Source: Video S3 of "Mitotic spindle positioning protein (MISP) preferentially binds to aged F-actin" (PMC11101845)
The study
The authors use purified proteins and TIRF microscopy to test how MISP, an actin-bundling protein found at the basal rootlets of intestinal microvilli, interacts with actin filaments and organises them. No cells are present.

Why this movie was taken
It is part of the bundling polarity assays. Untethered, polymerising actin filaments (500 nM rabbit muscle actin, partly rhodamine-labelled, shown in white/grey) are filmed near the glass of an uncoated flow channel. Left panel: control, actin without MISP. Middle and right panels: actin plus soluble human EGFP-MISP (50 nM in the methods); the MISP channel is not shown. The three panels are separate fields. Magenta and cyan arrowheads follow the barbed (fast-growing) ends of two chosen filaments in each panel, according to the legend of the matching figure. The printed clock (min:sec) runs from 00:00 to 16:30. Scale bar 4 µm.

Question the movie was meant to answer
How do pairs of growing filaments behave and become arranged relative to each other over time, with and without MISP?

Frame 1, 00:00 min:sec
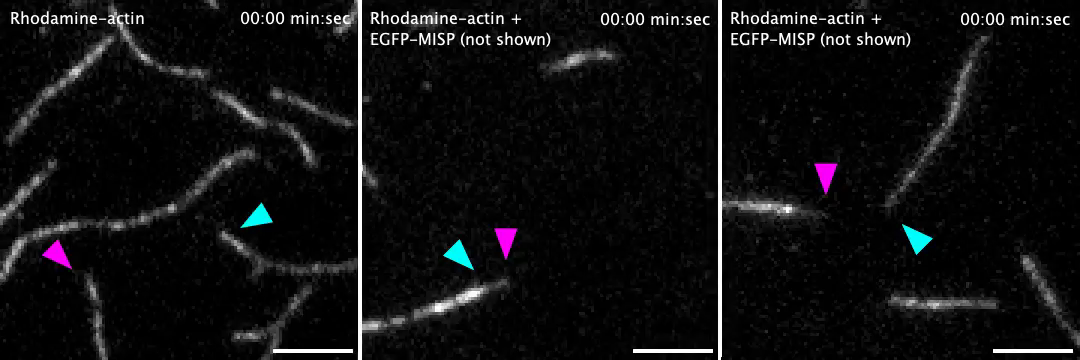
Purified actin is polymerising here with no cell around it: ATP-actin monomers add mainly at each filament's barbed end, and the rhodamine-labelled fraction makes filaments near the glass visible. Actin alone has no crosslinker, so filaments that meet should cross or drift apart. MISP can bind filaments side to side, and because actin is polar, a bundle can be parallel (barbed ends pointing the same way) or antiparallel. In microvillar rootlets, where MISP resides, the core filaments are parallel, so the assay asks whether MISP itself imposes that polarity or accepts either.

In the control, filaments are already several micrometres long, gently bent and variously oriented; the two marked barbed ends belong to separate filaments. In the middle MISP field, the marked ends lie close together on what looks like one strand, brighter behind the cyan-marked end and dimmer beyond it to the magenta-marked tip. This fits two filaments already aligned in parallel, one leading, though uneven labelling could also vary the brightness. In the right MISP field, the marked filaments are still apart, their barbed ends facing across a small gap, so growth could bring them into contact. One frame cannot show growth, and filament density cannot be compared across fields without knowing each one's polymerisation history.

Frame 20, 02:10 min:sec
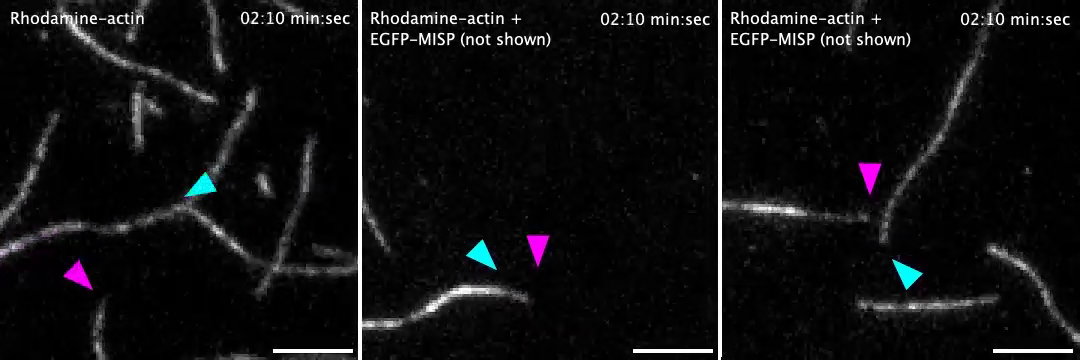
Barbed-end growth is now carrying the MISP-field filaments toward each other, while the control shows that contact alone does not make a bundle. Without MISP, both marked filaments meet the same long filament: one touches it end-on and draws away, the other crosses it, slips back and touches again by 02:10. Neither aligns with it, as expected when thermal motion separates filaments with no crosslinker.

In the right MISP field, the magenta-marked tip extends roughly 2 µm as a dim new segment while the brighter stretch behind barely moves, so this is elongation rather than sliding. That is about 6 subunits per second, plausible for 500 nM actin. The cyan-marked end grows past it, leaving the two very close but not visibly joined.

In the middle field, both marked positions advance and the strand bends as one. This supports, without proving, two parallel filaments held together, probably by MISP, with both barbed ends still free to add actin.

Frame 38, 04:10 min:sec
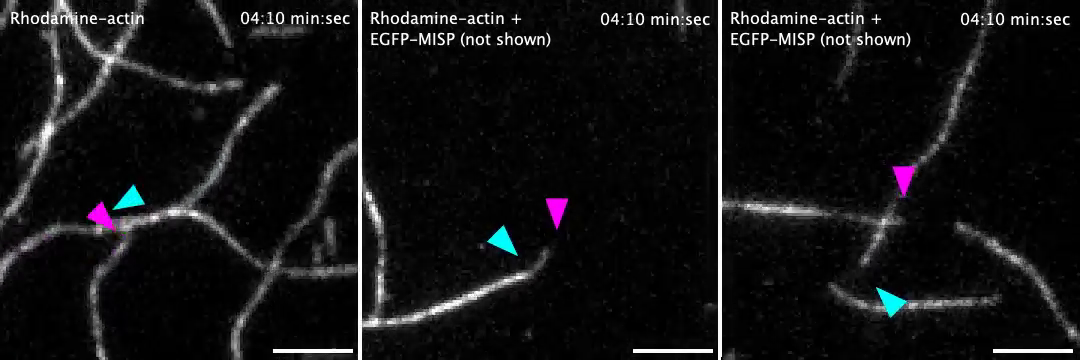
Growth has brought all three marked pairs into contact, but they are not arranged alike. In the right MISP field, the magenta-marked filament meets the cyan-marked one by about 02:50, and both barbed ends then elongate past the contact, making a persistent X. MISP may be holding the junction, but a crossing alone cannot show that. Because the ends grow toward opposite sides at an obtuse angle, zippering the shallow way would give an antiparallel pair.

In the middle field, the strand lengthens by roughly 1.5 µm, and a stretch grown by the leading filament about doubles in brightness as the trailing end passes it, as a second filament alongside would do. This strengthens the case for a parallel pair, both barbed ends growing at similar rates.

Actin can also align without MISP. The control's cyan-marked filament lies along the long filament from about 02:30, and by 04:10 their shared, brighter stretch is roughly 3 µm long. With no crosslinker present, this is probably confinement near the glass or crowding, so durability is what matters. The magenta-marked tip still only touches, detaches and returns.

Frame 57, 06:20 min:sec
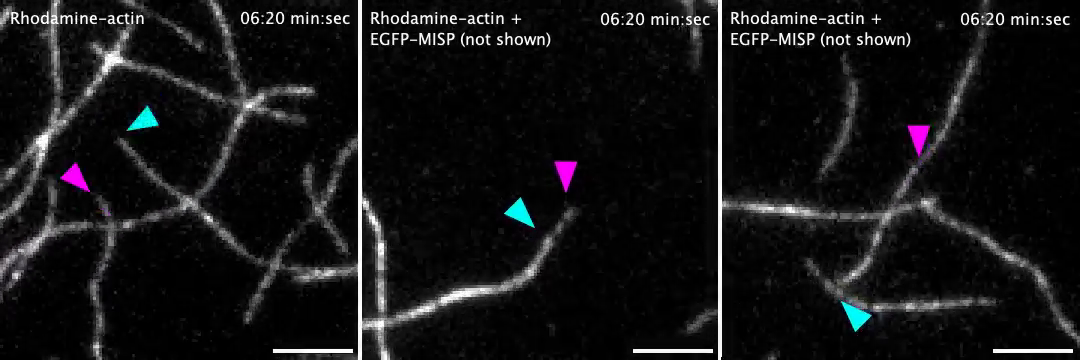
Actin's side-by-side contact proves short-lived without MISP. The control's cyan-marked filament stays aligned with its long neighbour at 04:30, about two minutes after they came together, but by 04:40 it has peeled away along almost the whole overlap, leaving a single crossing that lasts to 06:20. Thermal bending probably separates them because nothing bridges their sides. The magenta-marked filament detaches, returns and finally crosses the same neighbour.

In the middle MISP field, the paired strand instead lengthens and bends as one without splaying. Both marked ends advance by about 1.5–2 µm, roughly 5 subunits per second, so the apparent parallel bundle still permits barbed-end growth, probably with MISP linking the filaments as they extend.

In the right field, the X persists while both ends elongate. The magenta-marked tip curves toward the cyan-marked filament's shaft around 05:10–05:40, the direction that would make an antiparallel pair, but stable zippering is not clear: by 06:20 the filament seems to splay toward a third filament. Because the control also keeps a crossing, the X's persistence alone is weak evidence for MISP crosslinking.

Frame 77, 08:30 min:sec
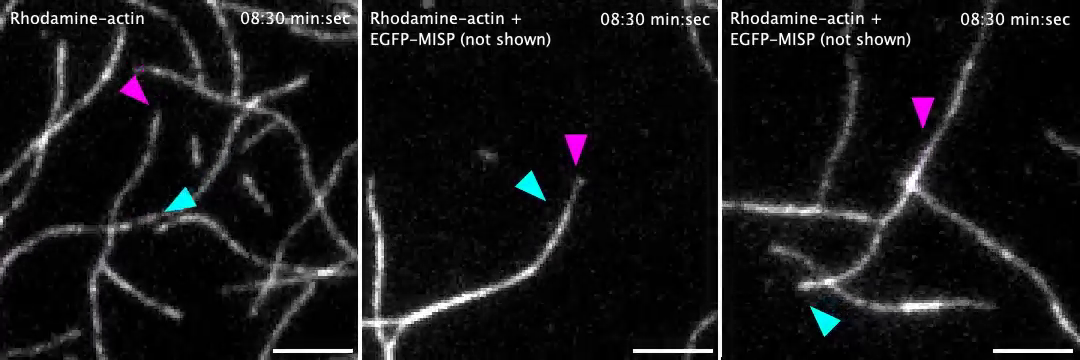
MISP now appears to accept opposite polarity. In the right field, the magenta-marked filament turns at its crossing and lies along the cyan-marked filament's shaft from about 06:40. Their shared stretch brightens and still holds at 08:30, while the two barbed ends extend in opposite directions, making this an antiparallel overlap. The splay I noted at 06:20 was therefore transient. A third filament reaches the same junction, so part of the brightest spot is probably extra overlap. The cyan-marked end grows by about 2 µm and crosses the filament below it.

In the middle field, both marked ends advance another 1.5 µm or so with a similar lag and no splaying. The pair also gains a partner: a filament end that had been swinging freely touches the strand's rear around 06:50, lies along it from about 07:10 and stays, turning sharply where it joins and brightening that stretch. MISP has probably captured its side, though its polarity is unclear.

Without MISP, the cyan-marked filament slips back out of its crossing by about 07:00 and then lies only loosely against its neighbour over a short stretch. The magenta-marked tip advances 4–5 µm beyond its crossing, too fast for the growth rates estimated earlier, so it probably also slides freely across the contact.

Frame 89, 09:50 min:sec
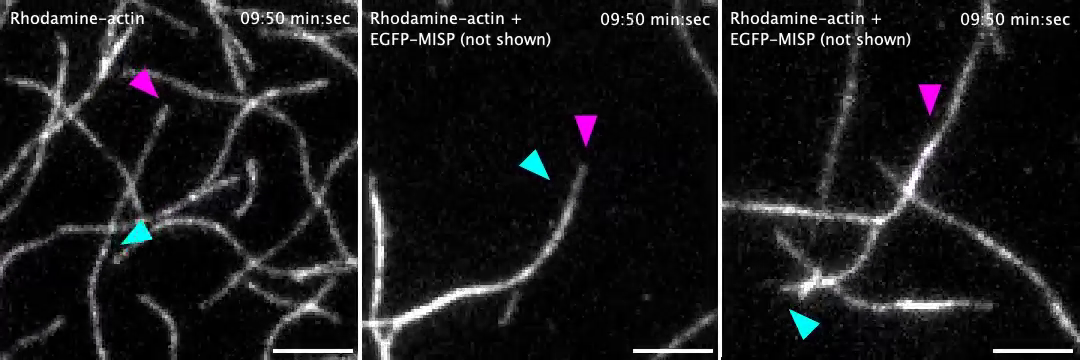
MISP-bound actin keeps its antiparallel arrangement while the overlap itself grows. In the right field, the magenta-marked barbed end advances roughly 0.8 µm along the cyan-marked filament's shaft, and the bright shared stretch lengthens behind it, so the growing tip is probably captured as it extends. From about 09:00 the third filament's end pokes out on the far side of the shaft. It therefore crosses rather than aligns, and the bright stretch beyond it cannot be its overlap, which strengthens the antiparallel reading. The cyan-marked end also grows by about 1 µm beyond its crossing with the filament below, and a short free filament lands on that stretch around 09:40–09:50.

In the middle field, both ends gain about 1 µm, near 5 subunits per second, and the parallel pair stays together. The filament captured at its rear also stays attached. A short filament arrives at its side by 09:50, but whether it binds is unclear.

Without MISP, the cyan-marked filament still touches its neighbour over a short stretch, but its end slips past the contact by 09:00 and moves about 2.5 µm in all, while the magenta-marked tip gains much less. Such unequal movement suggests thermal sliding added to growth, with no lasting alignment.

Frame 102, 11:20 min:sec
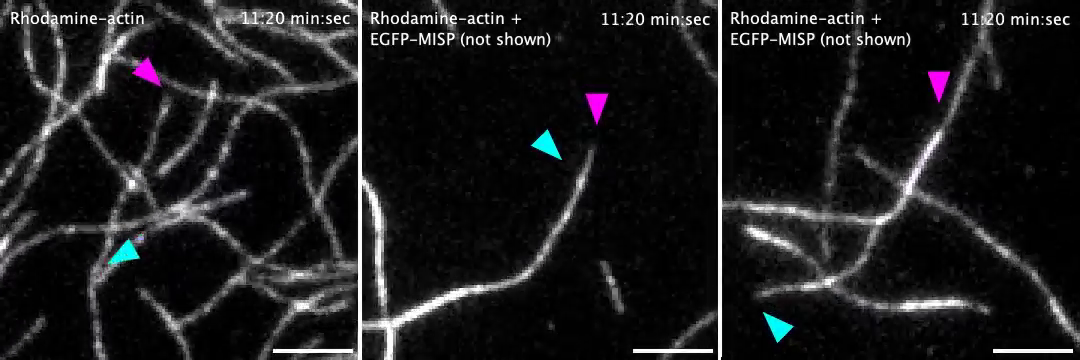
MISP-bound actin in both arrangements stays together and keeps growing. In the right field, the magenta-marked barbed end gains about 0.7 µm and the bright antiparallel overlap lengthens with it, still aligned with the shaft. The cyan-marked end swings briefly around 10:20 and extends about 1.3 µm in the opposite direction, its older crossing with the filament below holding without visible zippering. That lower filament gains a partner of its own: a short free filament meets its dim end at an angle around 10:00, lies along it from 10:10, and the stretch stays clearly brighter to 11:20. MISP probably bridges these two sides.

In the middle field, both ends advance roughly 1 µm, about 4 subunits per second, with a similar lag. The short filament beside the strand leaves by 10:00. A short filament, perhaps the same one, touches the strand around 10:50–11:10 and is apart again by 11:20. So contact with MISP present does not guarantee capture; comparison with the right field suggests that lasting attachment needs enough aligned overlap for several crosslinks.

Without MISP, the cyan-marked filament's shaft blurs at 10:00 and 11:00, probably from rapid thermal motion. Both marked filaments keep shifting across neighbours without lasting alignment.

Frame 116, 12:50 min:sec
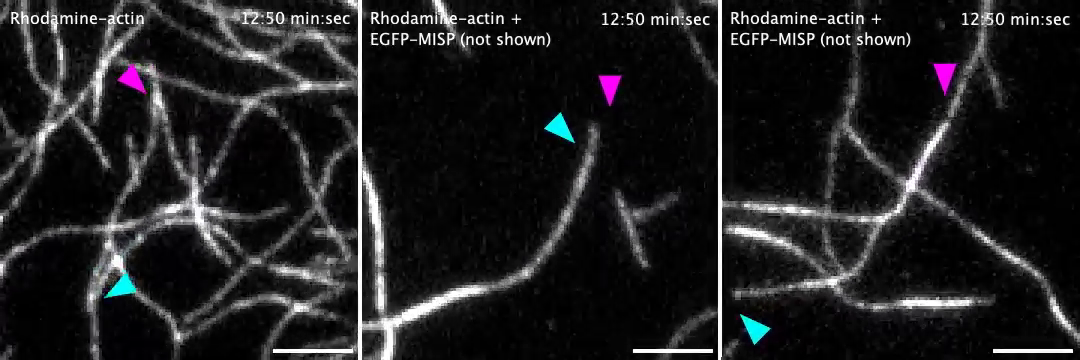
MISP-bound pairs keep growing without changing partners. In the right field, the cyan-marked barbed end extends about 1.1 µm while the magenta-marked end advances only about 0.5 µm the opposite way, still lying on the shared shaft, so the antiparallel overlap has now lasted about six minutes. The third filament lengthens past its crossing by roughly 1.5 µm and by 12:20 meets a neighbouring filament, which kinks at the contact and stays there to 12:50. MISP probably helps hold that junction, though a crossing alone is weak evidence.

In the middle field, both ends gain about 1.1 µm, near 4–5 subunits per second, with a similar lag: the parallel pair persists. Two short filaments meet nearby by 12:40, too recently to call bound.

Without MISP, the two marked filaments now meet each other. The cyan-marked end advances about 1.6 µm and from about 12:00 lies against the magenta-marked filament's shaft, their barbed ends pointing opposite ways. So an antiparallel contact can form without a crosslinker too; the cyan-marked filament's earlier alignment with the long filament came apart, so this one may as well. Other filaments swing and slide through nearby crossings.

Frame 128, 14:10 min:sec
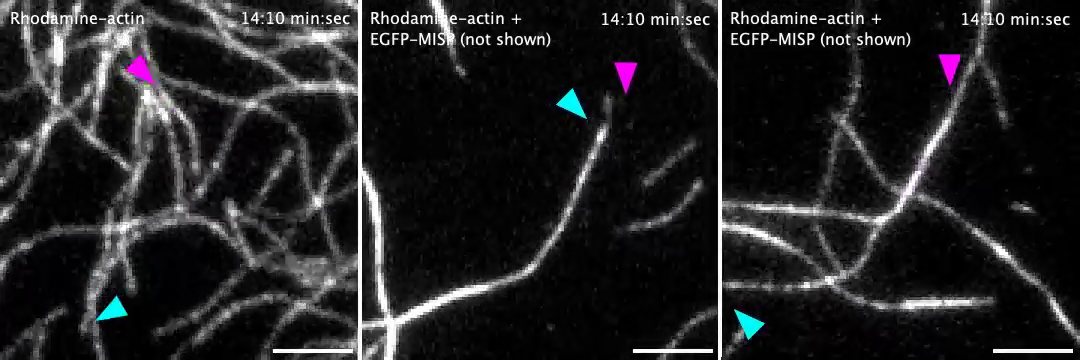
MISP still holds both kinds of pair while actin keeps growing. In the right field, the antiparallel overlap has now lasted about seven and a half minutes: the magenta-marked barbed end advances roughly 0.5 µm along the shared shaft without peeling off. The cyan-marked end grows out of view, so its rate can no longer be measured. The third filament stays at its crossing and bends there, probably held, but it does not clearly align.

In the middle field, both ends advance about 1–1.5 µm and the bright-to-dim step stays visible, so the parallel pair persists. The two short filaments separate by 13:20. One then touches the leading tip at 13:30–13:40, but both are free by 14:00, again showing that brief, end-on contact is not enough for capture.

Without MISP, the magenta-marked tip slips back from its neighbour by 13:10, then returns. Farther back, its shaft still has the cyan-marked filament beside it, antiparallel, but the two shafts open a visible gap above their contact around 13:30–13:50, and by 14:00 the cyan-marked end points away. Nearby bright convergences loosen and filaments re-form crossings elsewhere by 14:10. The control pair is therefore close but loosely held, perhaps by crowding.

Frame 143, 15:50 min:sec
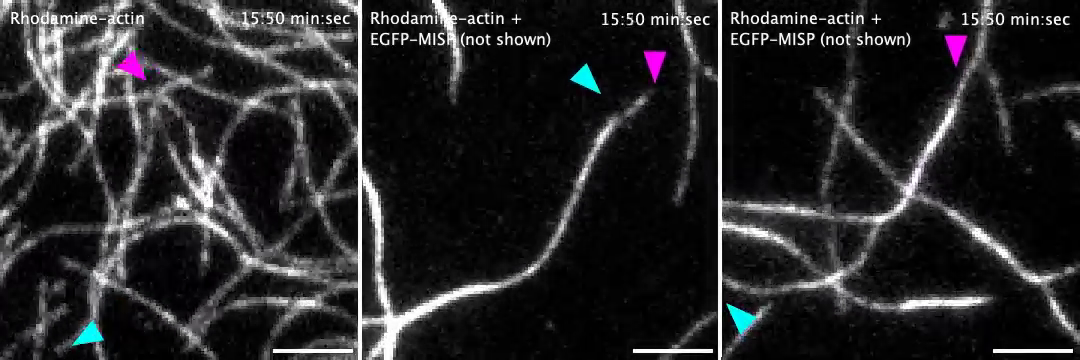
MISP-linked actin still holds both arrangements. In the right field, the antiparallel overlap has lasted about nine minutes, and the magenta-marked barbed end gains up to about 0.9 µm along the shared shaft. The third filament extends past its upper neighbour, whose kink relaxes into a plain crossing. That weakens my suggestion that MISP held this junction. The third filament's shaft farther back becomes about 1.4 times brighter, and from about 15:20 another filament branches away from it at a kink, so it has probably gained a side-by-side partner.

In the middle field, both ends advance about 1.5 µm, near 5 subunits per second. The dim leading tip swings sideways and back while the brighter shaft curves smoothly, as expected if only the tip is a single, more flexible filament. A short filament again fails to stay on this pair. Instead, the two short filaments meet end to end, hinge, and by 15:00 form one smooth line with a filament above, persisting to 15:50. This could be annealing or a short MISP-linked overlap.

Without MISP, the fan beneath the magenta marker spreads apart, and the cyan-marked end veers farther from the magenta-marked filament, though their shafts still touch behind it.

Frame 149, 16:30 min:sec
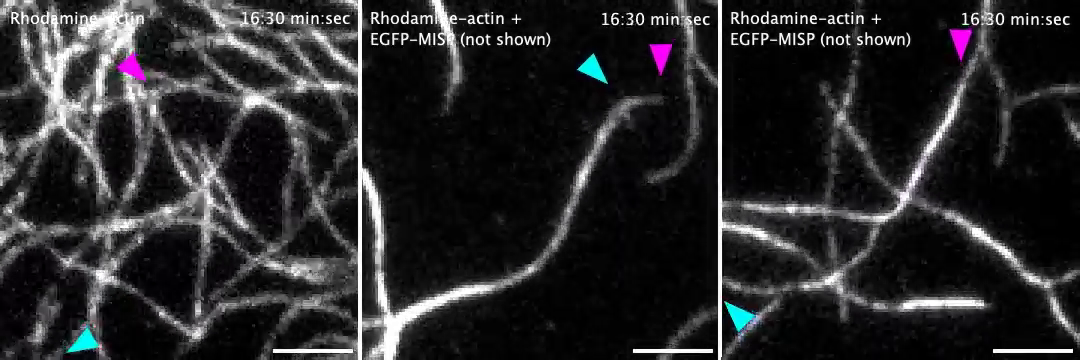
MISP-linked actin ends the movie with both arrangements intact and still growing. In the right field, the magenta-marked barbed end gains about 0.3 µm along the shared shaft, so the antiparallel overlap has lasted nearly ten minutes.

In the middle field, both ends advance about 0.5 µm, near 4–5 subunits per second. The dim tip bends sharply around 16:10–16:20 right where the trailing barbed end lies, leaving a brief small fork, then curves smoothly again while the shaft behind keeps its shape. This fits a flexible single filament emerging from a stiffer, linked pair. The line formed by the short filament bends into a hook without parting, which favours a real join, by annealing or overlap.

Without MISP, filaments beneath the magenta marker keep fanning apart, and others converge elsewhere within seconds.

MISP therefore appears to tolerate either polarity, although only one pair of each is marked and MISP itself is not shown. In microvilli, other factors probably set the parallel order.

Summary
Actin filaments elongate mainly at their barbed ends, while thermal motion brings neighbours together and pulls them apart. MISP can probably bridge aligned sides, turning contacts into lasting bundles.

Without MISP, the control's cyan-marked filament lies along a long neighbour from about 02:30, peels away by 04:40, then crosses and slides repeatedly. From about 12:00 it lies against the magenta-marked filament, antiparallel, but gaps open by 13:30 and its end veers away from 14:00. The filaments grow into a dense mesh.

With MISP, the middle field's marked ends point the same way on one strand from 00:00 and grow at roughly 4–5 subunits per second to 16:30. Brightness about doubles as the trailing end passes. In the right field, separate filaments form an X by about 02:50. One turns along the other's shaft at about 06:40, and this antiparallel overlap lengthens and survives to 16:30. Unmarked filaments are captured too: one joins the middle strand's rear at about 07:10, and a short one joins a lower filament in the right field at about 10:10. Other short filaments touch the middle pair and leave, so capture is not guaranteed.

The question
Without MISP, growing filaments cross, slide and align for about two minutes or only loosely. With MISP, marked pairs stay together while both partners elongate, either parallel (middle field, 00:00–16:30) or antiparallel (right field, alignment from 06:40 to 16:30).

The movie answers partly. Both orientations are fairly clear, most directly at 09:50 and 16:30. The difference lies in how long alignment lasts, not whether it occurs. The parallel pair is already formed at 00:00, so its assembly is not seen. Only one pair of each polarity is marked, giving no preference or frequency, and MISP's location is not shown. Filament density also differs between fields.

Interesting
The captured antiparallel tip slows, from about 6 subunits per second before contact (00:00–02:10) to roughly 3 on average after 06:40, while its partner's free end keeps about 5 (08:30–12:50). A fixed bright mark on the slowed filament barely moves, so backward sliding is unlikely to hide growth. MISP or the neighbouring shaft might hinder monomer addition, yet the parallel pair's trailing end, also growing along a neighbour, keeps pace. Confidence is low to moderate: this is one filament. Rates of many tips on antiparallel and parallel shafts, across MISP doses, would test it.

Captured filaments keep sharp bends where they join a shaft, both in the antiparallel pair (06:40–16:30) and at the rear of the middle strand (from 07:10). Binding energy along the overlap may therefore outweigh the bending cost. Confidence is moderate, since other filaments cross nearby. Bend radius against MISP concentration, with the EGFP channel, would test it.

In the parallel pair, the tip beyond the trailing barbed end swings by 15:50 and bends sharply at 16:10–16:20, while the shaft holds its shape. MISP linkage may stiffen the pair, although glass contact could also steady it. Confidence is moderate; measuring persistence length on passivated glass would help distinguish these.

